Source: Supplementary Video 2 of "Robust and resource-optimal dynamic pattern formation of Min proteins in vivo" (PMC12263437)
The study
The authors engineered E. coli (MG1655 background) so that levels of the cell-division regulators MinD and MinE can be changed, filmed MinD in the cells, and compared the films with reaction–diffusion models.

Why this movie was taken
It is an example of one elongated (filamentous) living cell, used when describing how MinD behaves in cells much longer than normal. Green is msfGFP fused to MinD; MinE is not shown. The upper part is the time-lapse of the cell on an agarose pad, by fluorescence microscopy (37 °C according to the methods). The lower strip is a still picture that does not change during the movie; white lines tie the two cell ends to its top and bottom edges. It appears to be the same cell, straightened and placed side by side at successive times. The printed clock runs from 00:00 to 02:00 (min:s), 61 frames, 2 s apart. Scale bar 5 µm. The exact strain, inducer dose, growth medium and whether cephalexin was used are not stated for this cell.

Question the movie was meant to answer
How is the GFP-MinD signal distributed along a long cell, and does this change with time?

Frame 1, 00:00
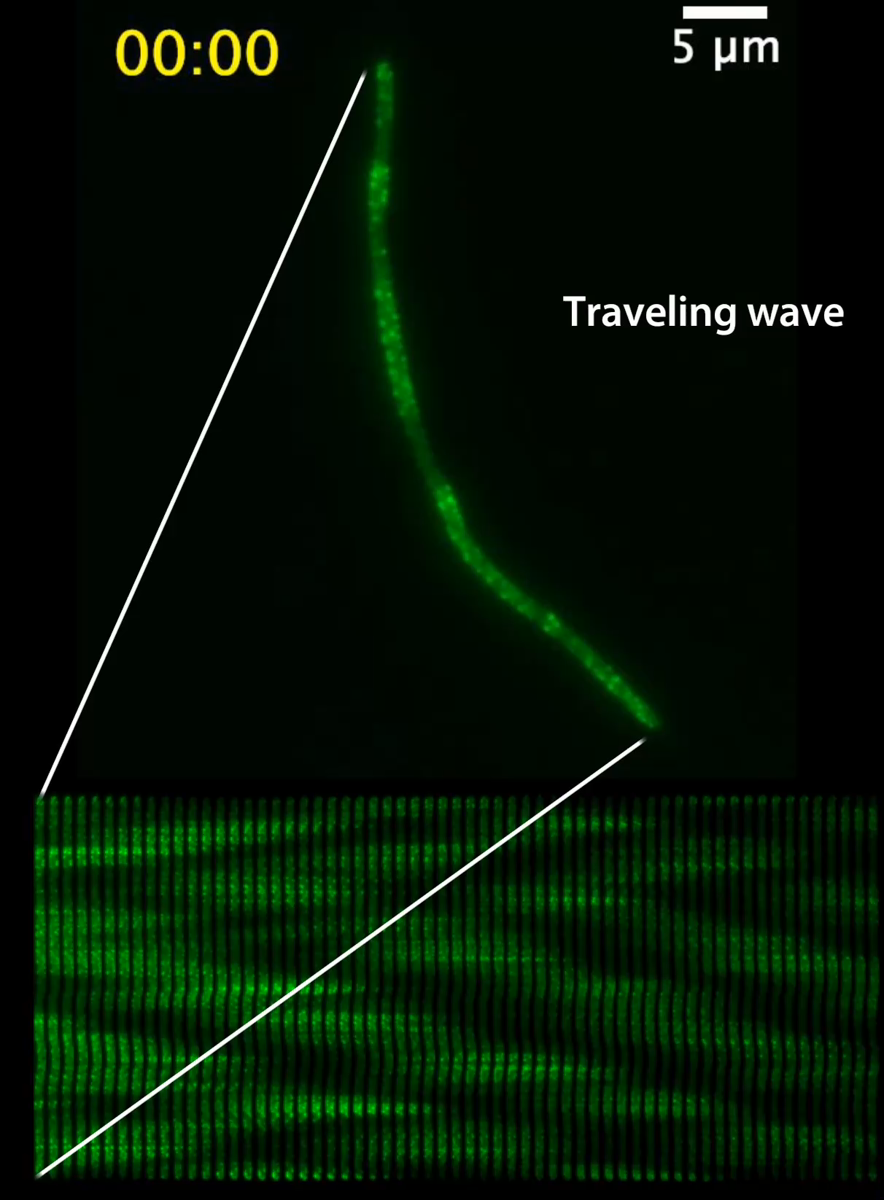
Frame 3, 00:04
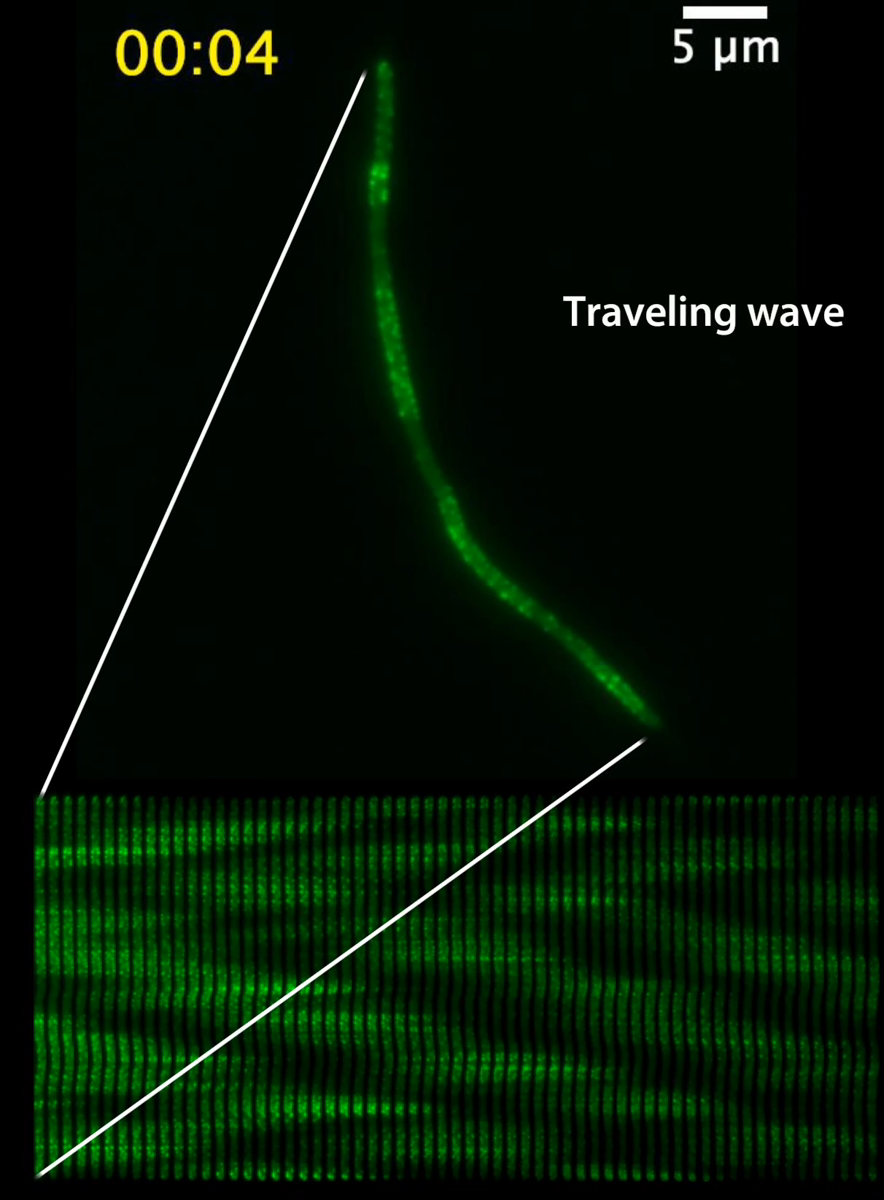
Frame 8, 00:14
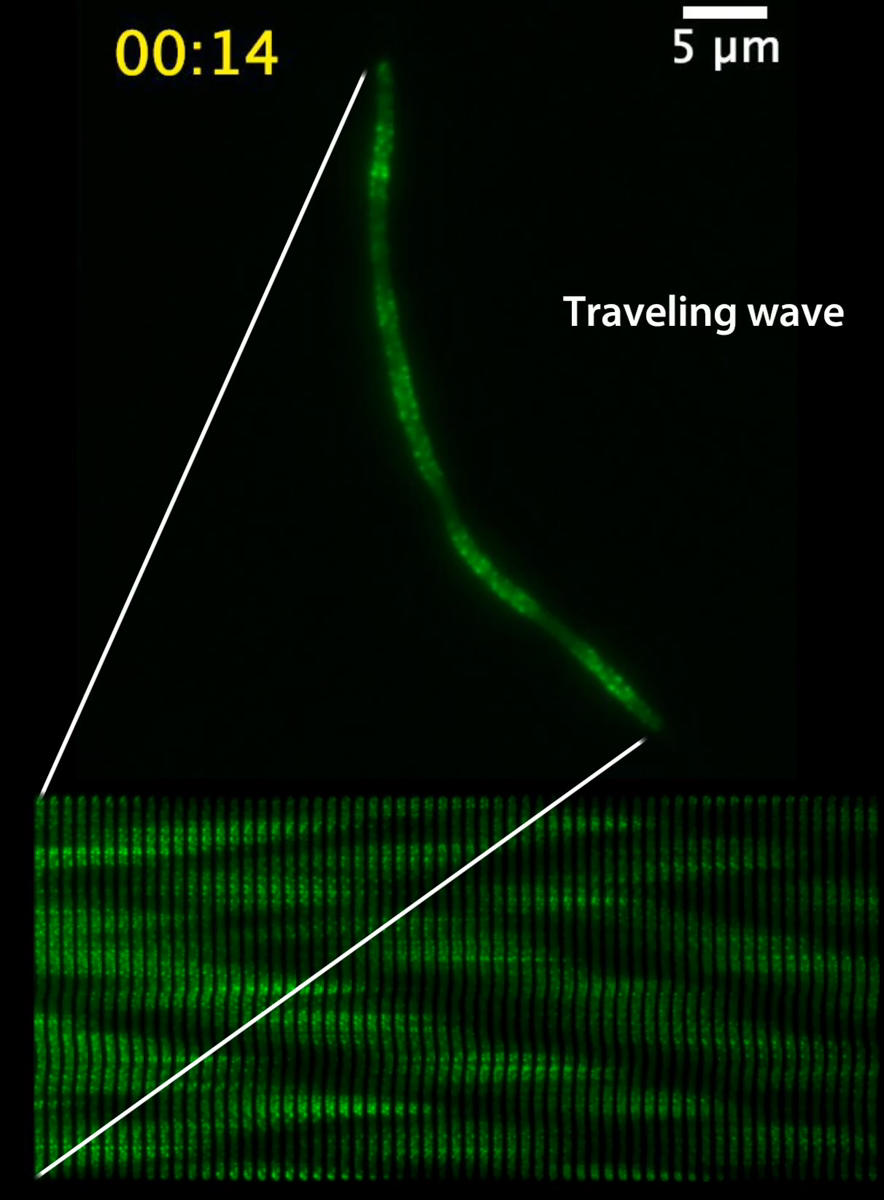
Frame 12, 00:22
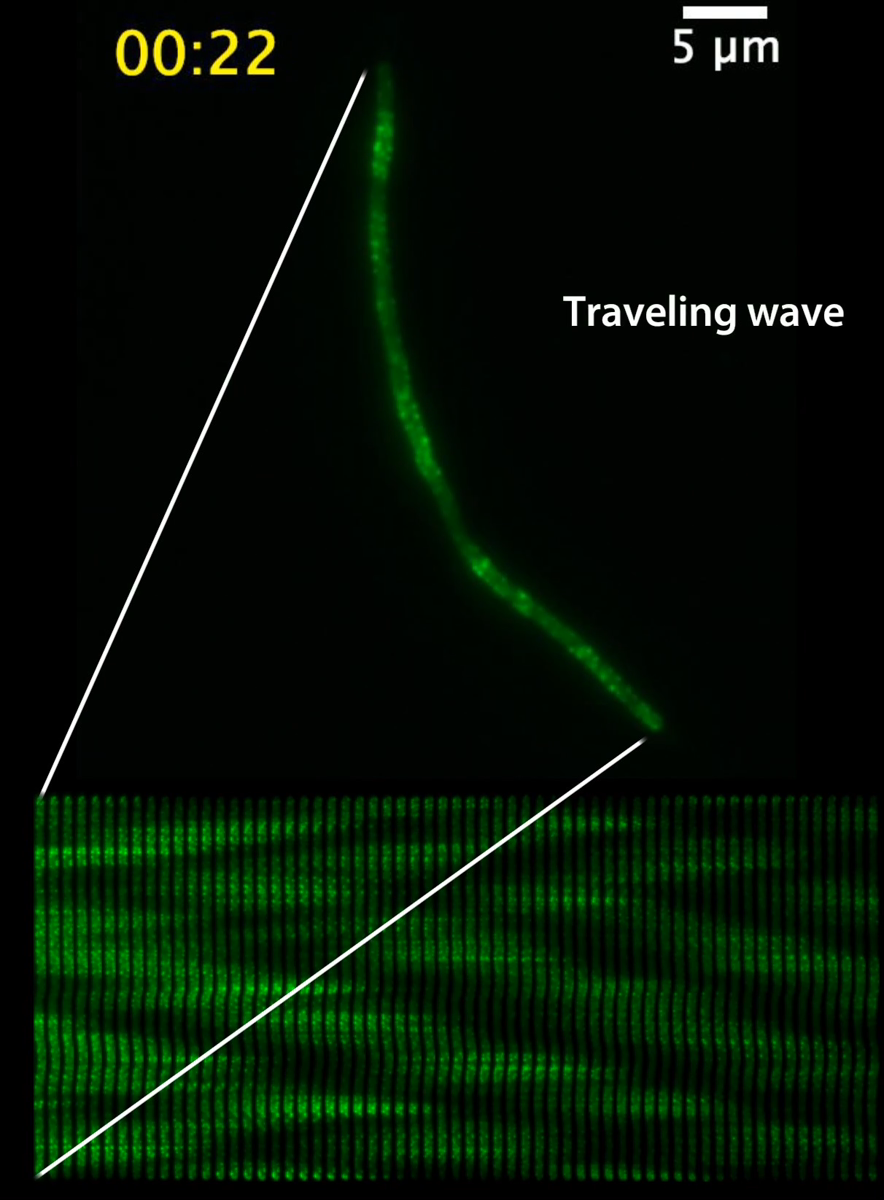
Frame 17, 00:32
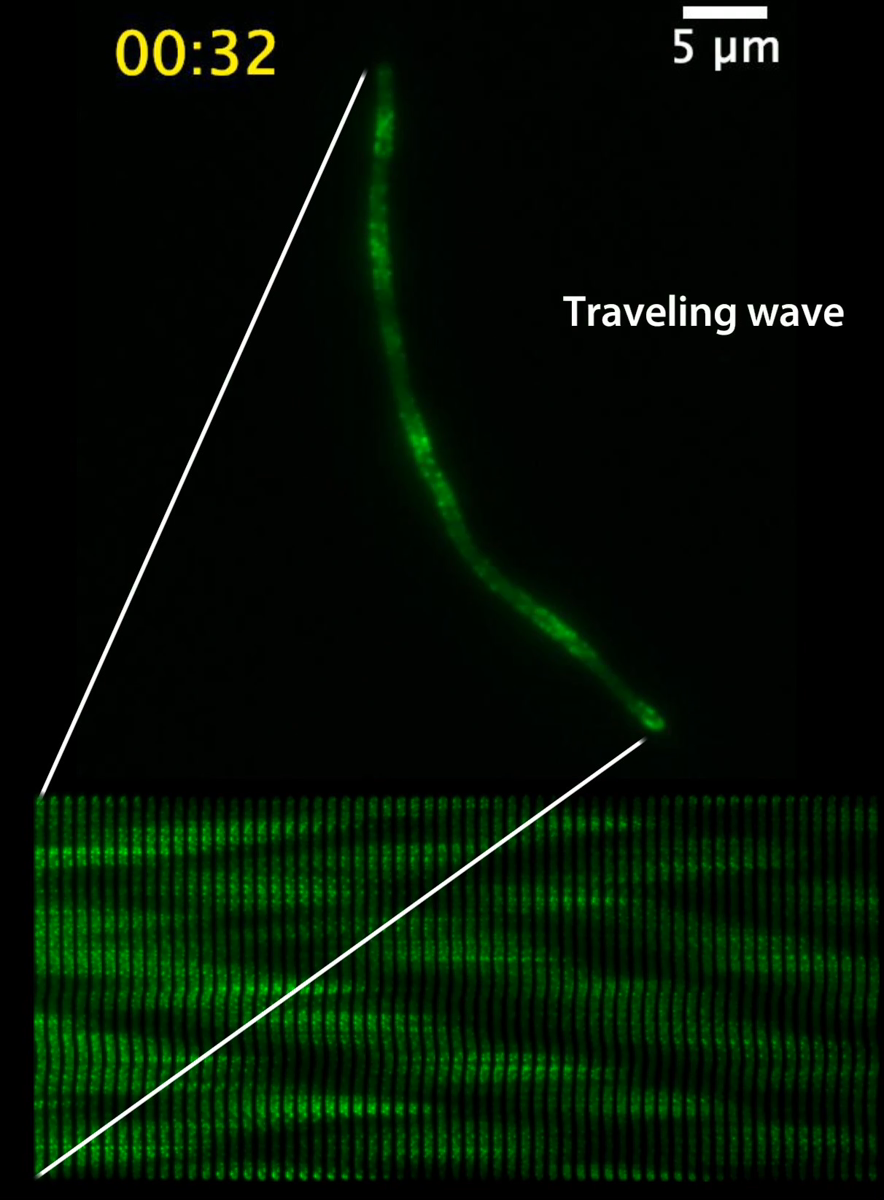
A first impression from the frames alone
An internal, off-centre source emits MinD waves toward both poles in successive cycles. Seen: the long zone divides near here by 00:14, a fresh zone condenses by 00:58 and feeds both sides by 01:14, and another condenses by 01:46 and does the same by 02:00. Waves diverge and none is seen entering this stretch from elsewhere. Inference: this could be a persistent pacemaker set by local MinD:MinE ratio or geometry, or a phase defect left over from initial conditions. The background does not mention a source. The source zones do not return to exactly the same centre, so a drifting defect is possible.

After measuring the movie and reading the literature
Min waves leave an off-centre source zone
In this one very long E. coli cell, filmed for about two and a half cycles, MinD waves run in opposite directions from a stretch about a quarter of the way along the cell, an ordinary wave "source" that the source paper already names in its Methods and shows in its simulations.

Two cautions come first. This is one cell over about 2.5 cycles, and 79 of 400 phase-random surrogates gave an internal source as strong. The tests that would separate a fixed pacemaker from a mobile defect (long filming, pattern reset, MinE imaging) cannot be run here.

In this 45.5 µm filament, MinD zones travel in opposite directions on either side of a stretch near 10-15 µm from the upper pole, about 8-12 µm from mid-cell and in the half away from the bend. Upward motion dominates at 4-10 µm, downward motion at 14-38 µm. Directional filtering and lags between neighbours agree, and the split is in both halves of the film. The same measure reads synthetic sources, one-way waves and standing waves correctly, and finds no source in the standing-wave cell of Video 1.

The reader's description fits 2 of 3 cycles. Zones near 16-18 µm give way to daughters near 11-12 and 23 µm twice. The third does not: the zone seen at 01:46 had moved down continuously from 12.9 µm at 01:24, so something does enter the stretch. The core resembles a small standing wave of alternating stripes. The upward arm weakens late, and a sink in the lower half slides from 36 µm almost to the pole.

Nothing marks the place as a pacemaker. Mean MinD there is average and the sharpest curvature lies elsewhere. Periods are slightly shorter near the source, but too coarse to trust. The sign change moves out and back by about 5 µm, so neither fixity nor drift is shown. Any cell carrying waves in both directions must have a source or sink between them (established knowledge). Of the two other movies measured, one, Video 3, also has an internal source, near 36-38 µm of about 71 µm.

The source paper covers this. Its Methods state that opposite directions in different regions give 'source' and 'sink' defects, and point to simulated kymographs in Fig. 3c. One shows waves leaving mid-cell both ways; another shows a source with sinks. These start near uniform with 1% noise, so local heterogeneity is not needed. The main text's 'unidirectional' does not fit this cell as a whole; the Methods supply the qualification. Earlier in vivo work described pole-to-pole travelling waves.

Seen: diverging waves. Inferred, at about 80%: an ordinary source defect left by pattern formation. The only thing left as new is its position in one cell.

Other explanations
1. Mixed standing/travelling pattern whose chance phases look like a source for two minutes (about 12%). For: 20% of surrogates do so; the third cycle does not divide cleanly; the core alternates like a standing wave. Against: present in both halves of the film and in lag analysis.
2. Fixed pacemaker from local MinD:MinE ratio or geometry (about 6%). For: the source stays within 10.4-15.1 µm with no net displacement; period estimates at 6-18 µm (43.6-47.6 s) are slightly shorter than at 18-38 µm (47.6-56.9 s), though coarse, and 39-42 µm gives 46.5 s too. Against: time-mean MinD there is average, 0.97-1.00 (1.11-1.15 at 18-24 µm); the curvature peak is at 30 µm; the models need no heterogeneity. MinE and nucleoids not imaged.
3. Artefact of bleaching, saturation or display (under 2%). Bleaching was normalised, no duplicate frames, and the authors' own still strip shows the diverging bands. Cell drift was not measured separately; frames show none by eye.

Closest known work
Nearest: PMC12263437 (source paper, opened): names source/sink defects and simulates them. What is left as new is only the position and timing in this one cell. PMC3854456 (opened, passages): predicts and confirms in living E. coli travelling waves that start at one pole and run to the other, with occasional direction changes in stochastic simulations; no internal source in the passages read. PMC5217063 (opened, passages): in vitro, travelling waves form when bands from counter-rotating spirals collide, a 2D relative. PMC9177070 (opened, keyword passages only): travelling versus standing Min waves in artificial cells; nothing on wave sources found.

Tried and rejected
First centreline strayed onto overlay graphics near the top pole; redone with guide points. A shorter local period as a pacemaker sign: slight trend, not trustworthy with 2.5 cycles. A curvature or mean-intensity anomaly at the source: not found. The surrogate test came out against treating the source as exceptional (79 of 400). Not possible here: long filming, pattern reset, MinE imaging.

